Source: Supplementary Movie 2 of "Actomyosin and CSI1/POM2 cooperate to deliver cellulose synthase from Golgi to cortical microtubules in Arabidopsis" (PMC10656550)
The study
The authors use live imaging of Arabidopsis seedlings to ask how cellulose synthase, which makes cellulose at the plasma membrane, leaves the Golgi apparatus. They follow STELLO (STL) proteins, which are found at the Golgi and in some small compartments containing cellulose synthase (called SmaCCs/MASCs).

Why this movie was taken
It is part of the basic description, in non-stressed cells. It shows an epidermal cell in the basal, no longer growing region of a 4-day-old dark-grown hypocotyl, by spinning disk confocal microscopy. GFP-STL2 is green; tdTomato-CesA6 (tdt-CesA6, a cellulose synthase subunit) is magenta; overlap looks whitish. The paper identifies the ring-shaped bodies as Golgi. The yellow arrow marks one Golgi body; a yellow arrowhead marks another point the authors follow. Single merged panel. The printed clock runs from 0 to 40 s over 9 frames, so about 5 s apart. Scale bar 2 µm. The exact genetic background of this dual-marker line is not stated.

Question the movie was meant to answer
Where do small compartments carrying STL2 and CesA6 come from, and how, if at all, are they related to the Golgi?

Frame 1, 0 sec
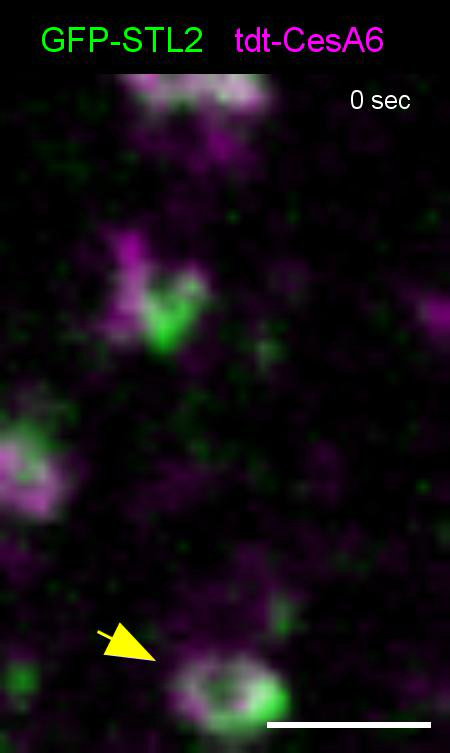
Cellulose synthase subunits such as CesA6 are assembled into complexes in the Golgi, with help from the Golgi-resident STELLO proteins. The complexes are then carried through post-Golgi compartments to the plasma membrane, where they spin cellulose. In other work, small CesA compartments (SmaCCs/MASCs) gather at the cell cortex under stress or when growth stops, and have been linked to both delivery and internalisation. Because STL2 normally resides in the Golgi, its presence with CesA6 in a small compartment would hint at a Golgi origin; watching one separate would be stronger evidence. This cell has stopped elongating but is not stressed, so any release here would belong to its ordinary traffic.

At the start, the arrowed Golgi body is an intact ring a little over 1 µm across. STL2 and CesA6 overlap around most of it, but STL2 is concentrated on one flank. In the Golgi farther up, CesA6 extends to one side of the STL2-rich part, so the two proteins share the organelle without being distributed identically; that part may be trans-side cisternae or an attached trans-Golgi network. A small, faint STL2-bearing body already lies just beside the arrowed Golgi, with little clear CesA6. One frame cannot tell whether it came from that Golgi or is merely passing.

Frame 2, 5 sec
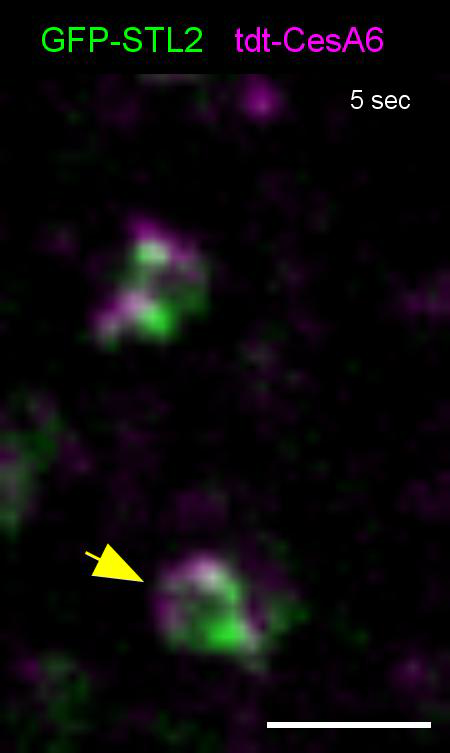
The arrowed Golgi travels through the cortical cytoplasm, covering about 1 µm in 5 s (roughly 0.2 µm/s). That is slow beside the average of about 0.7 µm/s reported for Golgi in another study (PMC8514473), but it is compatible with the myosin XI-driven movement along actin known for plant Golgi. The Golgi above barely shifts, so this is not drift of the whole cell, but its CesA6-rich regions now lie around a more open ring, probably because the stack has turned or tilted.

In the arrowed Golgi CesA6 seems to favour the leading rim and STL2 the opposite flank. The slower neighbour shows CesA6 displaced from STL2 in the same direction, by about 0.15 µm, so part of this is an offset between the two channels and is weak evidence of sorting. A short, faint extension carrying both proteins now projects from the STL2-rich flank, on the trailing side. It could be an early bud or tubule, or membrane stretched by movement, and it remains continuous with the ring, so nothing has been released. The faint STL2 body noted earlier seems to have stayed roughly in place while the Golgi moved up beside it, which weakens the idea that it was attached.

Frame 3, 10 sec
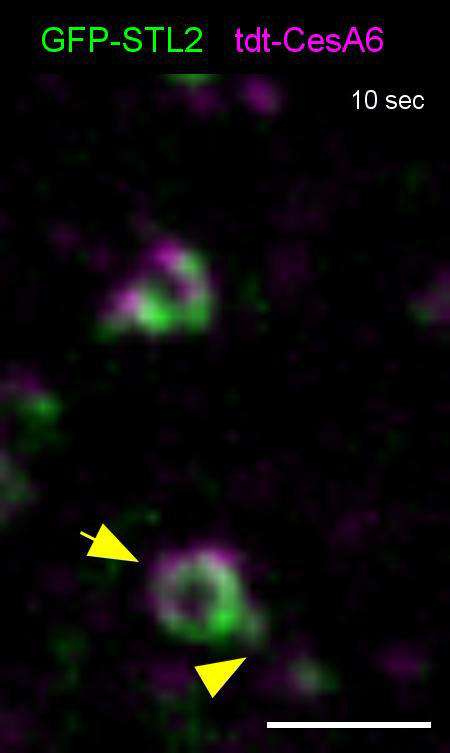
The arrowed Golgi has nearly stopped, moving only 0.1-0.2 µm since the last frame, and a protrusion persists on its STL2-rich flank. Pausing and resuming is typical of plant Golgi. Because the protrusion outlasts the run and is now a compact, rounded bulge rather than a trailing streak, simple stretching by movement is less likely. The bulge, marked by the arrowhead, carries STL2 with some CesA6 and still touches the ring, so it has not separated.

Its origin is ambiguous. It lies within about 0.3 µm of both the extension and the faint STL2 body of the previous frame, so it may be a bud growing from the Golgi, or that small body now touching or docked to the rim. A separate small body with both proteins lies about 0.9 µm beyond the bulge. This could instead be the faint STL2 body, displaced by about 0.8 µm, or a different one entering focus; a 5 s gap does not allow them to be traced. CesA6 again lies toward the side opposite the STL2-rich flank, but the neighbouring Golgi shows a similar displacement, so this does not establish separate domains.

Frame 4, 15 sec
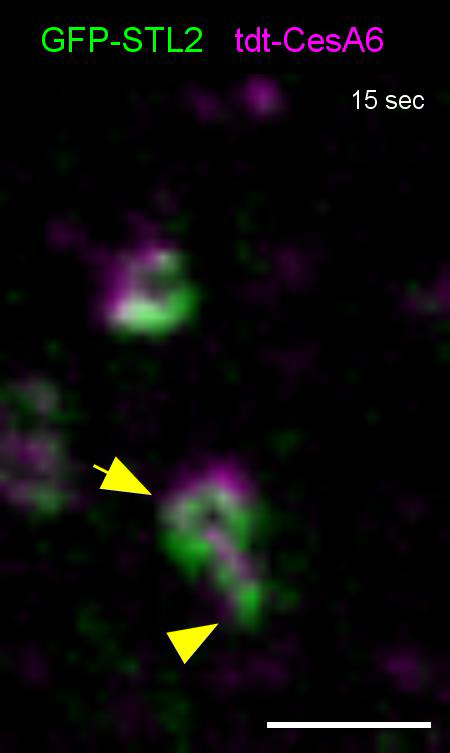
The arrowed Golgi has resumed its run, covering nearly 1 µm in 5 s, about the same speed as its first move, and its bulge has drawn out into a tubule-like extension up to about 1 µm long, of which some 0.7 µm is clear of the ring. The marked tip shifts only about 0.3 µm in the same direction, so the stack seems to be pulling away from a tip that lags behind. That tip is probably held by the cytoskeleton or cell cortex, though neither is labelled. My earlier note played down stretching too far: a bud or docked body may have come first, with movement now lengthening the neck.

STL2 is concentrated at the tip and CesA6 looks clearer along the shaft. However, the whole CesA6 ring lies about 0.3 µm ahead of the STL2 ring along the path, as expected if the moving Golgi was recorded in the two channels at slightly different moments. The overlap of both proteins in the extension is therefore firmer than their order along it. The extension looks continuous with the Golgi, so no compartment has been released, although a separate compartment being towed is not excluded. The small body seen beyond the bulge is no longer visible there, and its fate is unknown.

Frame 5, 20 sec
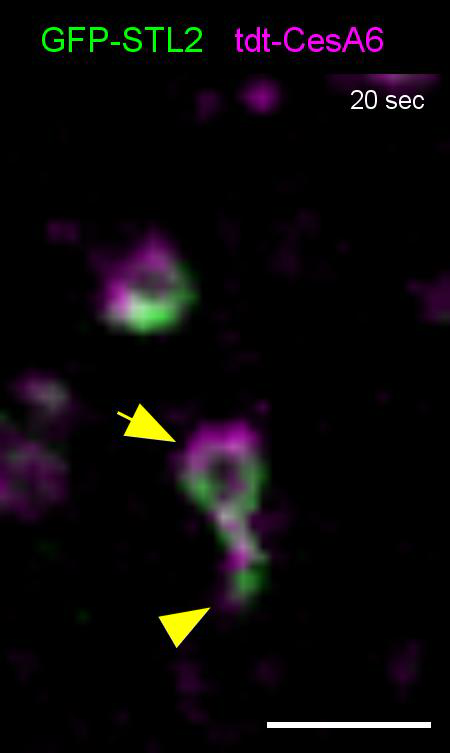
The arrowed Golgi keeps moving the same way but more slowly, about 0.5-0.7 µm in 5 s, while the marked tip follows by only about 0.2 µm. The tubule therefore stands farther out from the ring, with roughly 1.1 µm now clear of it. The ring tapers into the tubule's base, as expected if the membrane is under tension between a moving stack and a tip that is held or dragged. This continuity makes a separate compartment being towed less likely, although a tight docking site could still be unresolved.

Both proteins run along the neck and end in a brighter swelling near the tip. The CesA6-rich patch sits just short of the STL2-rich tip, and CesA6 on the ring's leading rim is displaced in the same direction by a similar amount, so these are better explained by an offset between the two exposures than by sorting. Once that is allowed for, both proteins dip just before the swelling; this narrowing may be a future scission site, but nothing has detached. About a third of the CesA6 signal of Golgi plus tubule now lies in the tubule, so most of it is still in the stack.

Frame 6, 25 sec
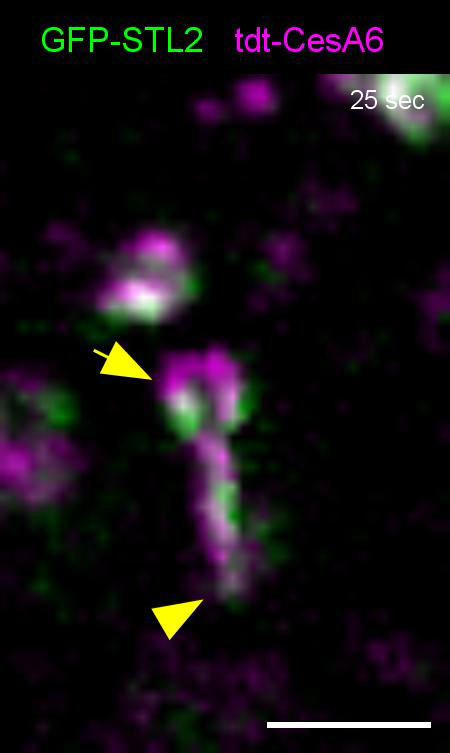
The arrowed Golgi speeds up again, moving about 1 µm in 5 s, while the marked tip slips only about 0.2 µm, mostly sideways. The tubule between them nearly doubles to roughly 2 µm. Extension thus tracks the separation of a moving stack from a lagging tip, strengthening the case that the tip is held, perhaps by cortical cytoskeleton, endoplasmic reticulum or plasma membrane, none of which is labelled. The tubule shows no obvious thinning, so the Golgi is probably feeding membrane into it, although its true width is below what this microscope resolves.

CesA6 runs along nearly the whole tubule, with STL2 strongest partway along and both fainter at the tip. The earlier STL2-rich tip has therefore faded or its protein has redistributed, and the narrowing I suggested as a scission site has not become a break. The ring now looks open where it meets the tubule, perhaps from pulling or tilt, but no gap clearly separates them, so nothing has been released.

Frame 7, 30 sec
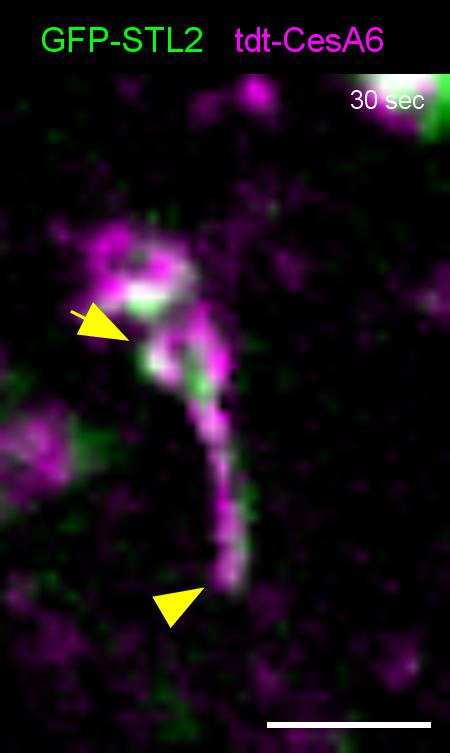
The arrowed Golgi advances about 0.5 µm, roughly half its last step, while the marked tip moves little more than 0.1 µm. The tubule lengthens to about 2.3 µm, again matching the growing distance between stack and tip, so the Golgi still seems to be drawing membrane out from a held end. As the stack veers, the tubule bends into a gentle arc. A freely pulled, taut tubule should straighten, so it is probably also restrained along its length by cytoplasm or an unlabelled structure.

The tubule looks slightly slimmer in its Golgi-side half, as might precede scission, though its width is at the limit of resolution, and CesA6 runs unbroken from one limb of the ring to the tip, so nothing has been released. STL2 is strongest at the tubule's base, dips near the middle and recovers along the outer part. The mid-shaft concentration therefore did not persist, but STL2 has not left the held end, so a piece detaching there could carry both proteins.

The stack now abuts the neighbouring Golgi. That crowding may have slowed it, but their blurred boundary does not show fusion or exchange.

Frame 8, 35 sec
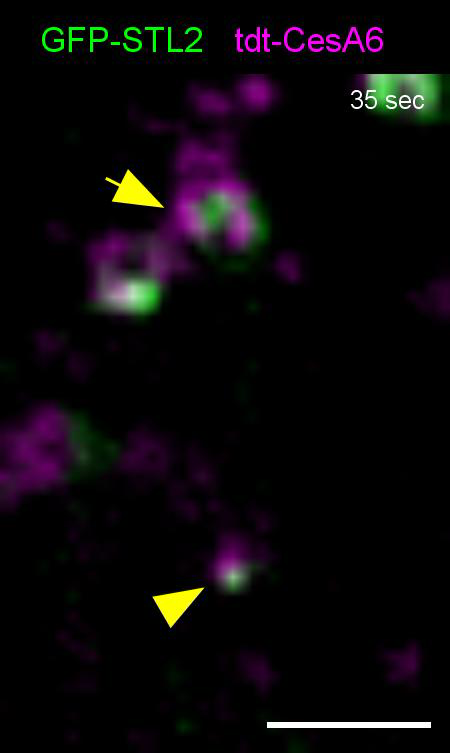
The tubule appears to have broken within this interval, leaving a small compartment that carries both STL2 and CesA6, so the Golgi itself is a plausible source of such bodies. The arrowed Golgi made its fastest run yet, about 1.7 µm in 5 s, past its neighbour, whose STL2-rich edge still identifies it; their contact was a passing one, without lasting fusion. The marked tip moved less than 0.2 µm and remains as a compact body, a few tenths of a micrometre across and close to the resolution limit, now over 3 µm from the ring. CesA6 lies slightly to the Golgi-facing side of STL2, but the two channels are offset that way in other organelles too, so no internal polarity follows.

The sudden pull against a held tip probably helped sever the membrane, perhaps with dynamin-related proteins, which are not labelled. The break itself fell between frames, so its site is unknown. The neighbour keeps most of its STL2 signal, so general dimming cannot explain the loss of the shaft. The body holds only about a fifth of the CesA6 in Golgi plus body, whereas nearly half was in the tubule before. That favours much of the shaft having recoiled into the Golgi over all of it collapsing into the tip, although fragmentation or loss from focus would also fit. A very thin residual thread is not excluded.

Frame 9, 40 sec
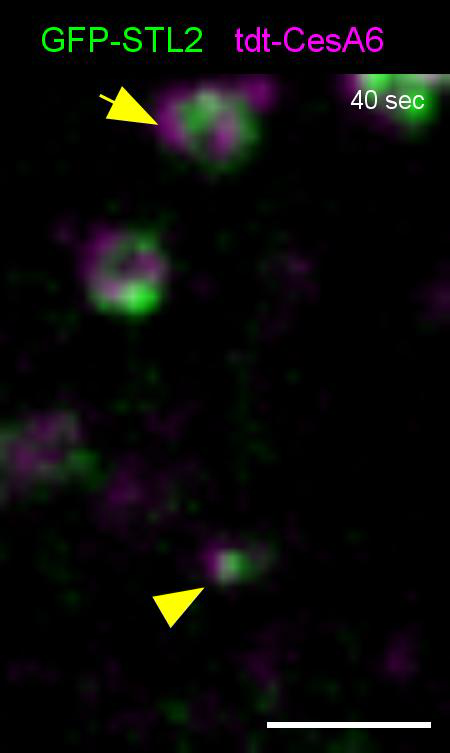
The small compartment now behaves as an independent body, supporting the view that it was released from the Golgi. The arrowed Golgi travels a little over 1 µm more while the compartment shifts only about 0.1 µm, leaving a gap of more than 4 µm. The tip lagged even while attached, so the stronger evidence is that no thick, CesA6-bearing tubule has returned. A very faint, broken line of STL2, only about a twentieth as bright as the Golgi, does lie along the tubule's former course and stops short of the compartment. It may be thinned or fragmented membrane left by the break, or an unrelated strand near focus, so complete separation is likely rather than certain. The Golgi's ring looks closed again on the side that fed the tubule, as if its membrane had recovered, and the neighbouring Golgi is a separate ring, confirming passing contact.

The compartment keeps both STL2 and CesA6. Their small sideways displacement is shared by the nearby Golgi, so it does not show that the body turned or rearranged. Its near-immobility suggests continued tethering, perhaps at the cortex. This single event supports a Golgi origin for some such compartments; whether this one delivers CesA6 to the plasma membrane is not shown.

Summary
Cellulose synthase is made ready in the Golgi, where STL2 and CesA6 share membrane, before it travels towards the plasma membrane. At 0 s the arrowed Golgi is an intact ring, with STL2 concentrated on one flank and a faint STL2 body lying just beside it. It moves in runs and pauses, a pattern that fits known actin-myosin transport. A short extension is present on the STL2-rich flank at 5 s and a compact bulge at 10 s. As the Golgi runs on, its tip lags and the bulge draws out into a tubule: up to about 1 µm long at 15 s, still short at 20 s, and about 2.3 µm by 30 s, with CesA6 running from ring to tip. Between 30 and 35 s the Golgi makes its fastest run, past a neighbouring Golgi, and the tubule apparently breaks. A small compartment carrying both proteins stays behind. At 40 s it is nearly stationary, more than 4 µm from a Golgi whose ring looks closed. Pulling against a held tip probably drove the lengthening and helped the break.

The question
The movie answers the question partly, with one persuasive example: a small STL2- and CesA6-bearing compartment can come directly from the Golgi by tubule extension and breakage. The continuous tubule at 20-30 s and isolated body at 35-40 s show the sequence. Two points remain open. The bulge at 10 s lies within about 0.3 µm of the faint body seen beside the Golgi at 5 s, so the tip might have begun as a docked compartment, although CesA6 continuous with the ring shows that Golgi membrane was drawn out. Release fell between exposures, and a very faint, broken STL2 line along the tubule's old course at 40 s may be residual membrane. The movie does not show how common this route is, whether all such compartments arise this way, or whether this one delivers CesA6 to the plasma membrane.

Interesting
First, from 10 to 40 s the Golgi moved nearly 6 µm, the tip under 1 µm. The tip is probably tethered, which I hold with moderate confidence. A companion movie of this study with labelled cytoskeleton shows a similar held tip, described there as anchored at microtubules while the Golgi runs along actin. Imaging CesA6 tubules with those markers, and depolymerising each filament system, would test whether the same anchor acts here.

Second, the body left at 35 s holds about a fifth of the CesA6 in Golgi plus body, whereas nearly half was in the tubule at 30 s. Much of the shaft may have recoiled into the Golgi, with only its end released; confidence is low, since focus changed. The apparent sorting of CesA6 from STL2 is weaker: CesA6 is displaced in much the same direction in neighbouring Golgi and farther in the fastest-moving one, which an offset between exposures explains. Faster, simultaneous two-channel imaging, with photobleaching of the tubule, would test both.

Third, the ring looks open at the tubule's base at 25-30 s and closed at 40 s. A cisternal rim may unravel, then reseal as membrane recoils. Confidence is low, since tilt could explain the opening. In companion movies the cis-Golgi marker SYP32 and the trans-Golgi network marker SYP61 stay largely out of STL2 tubules, which points to other Golgi cisternae as the source. Faster super-resolution imaging with medial and trans markers would show which membrane is pulled and where it goes.

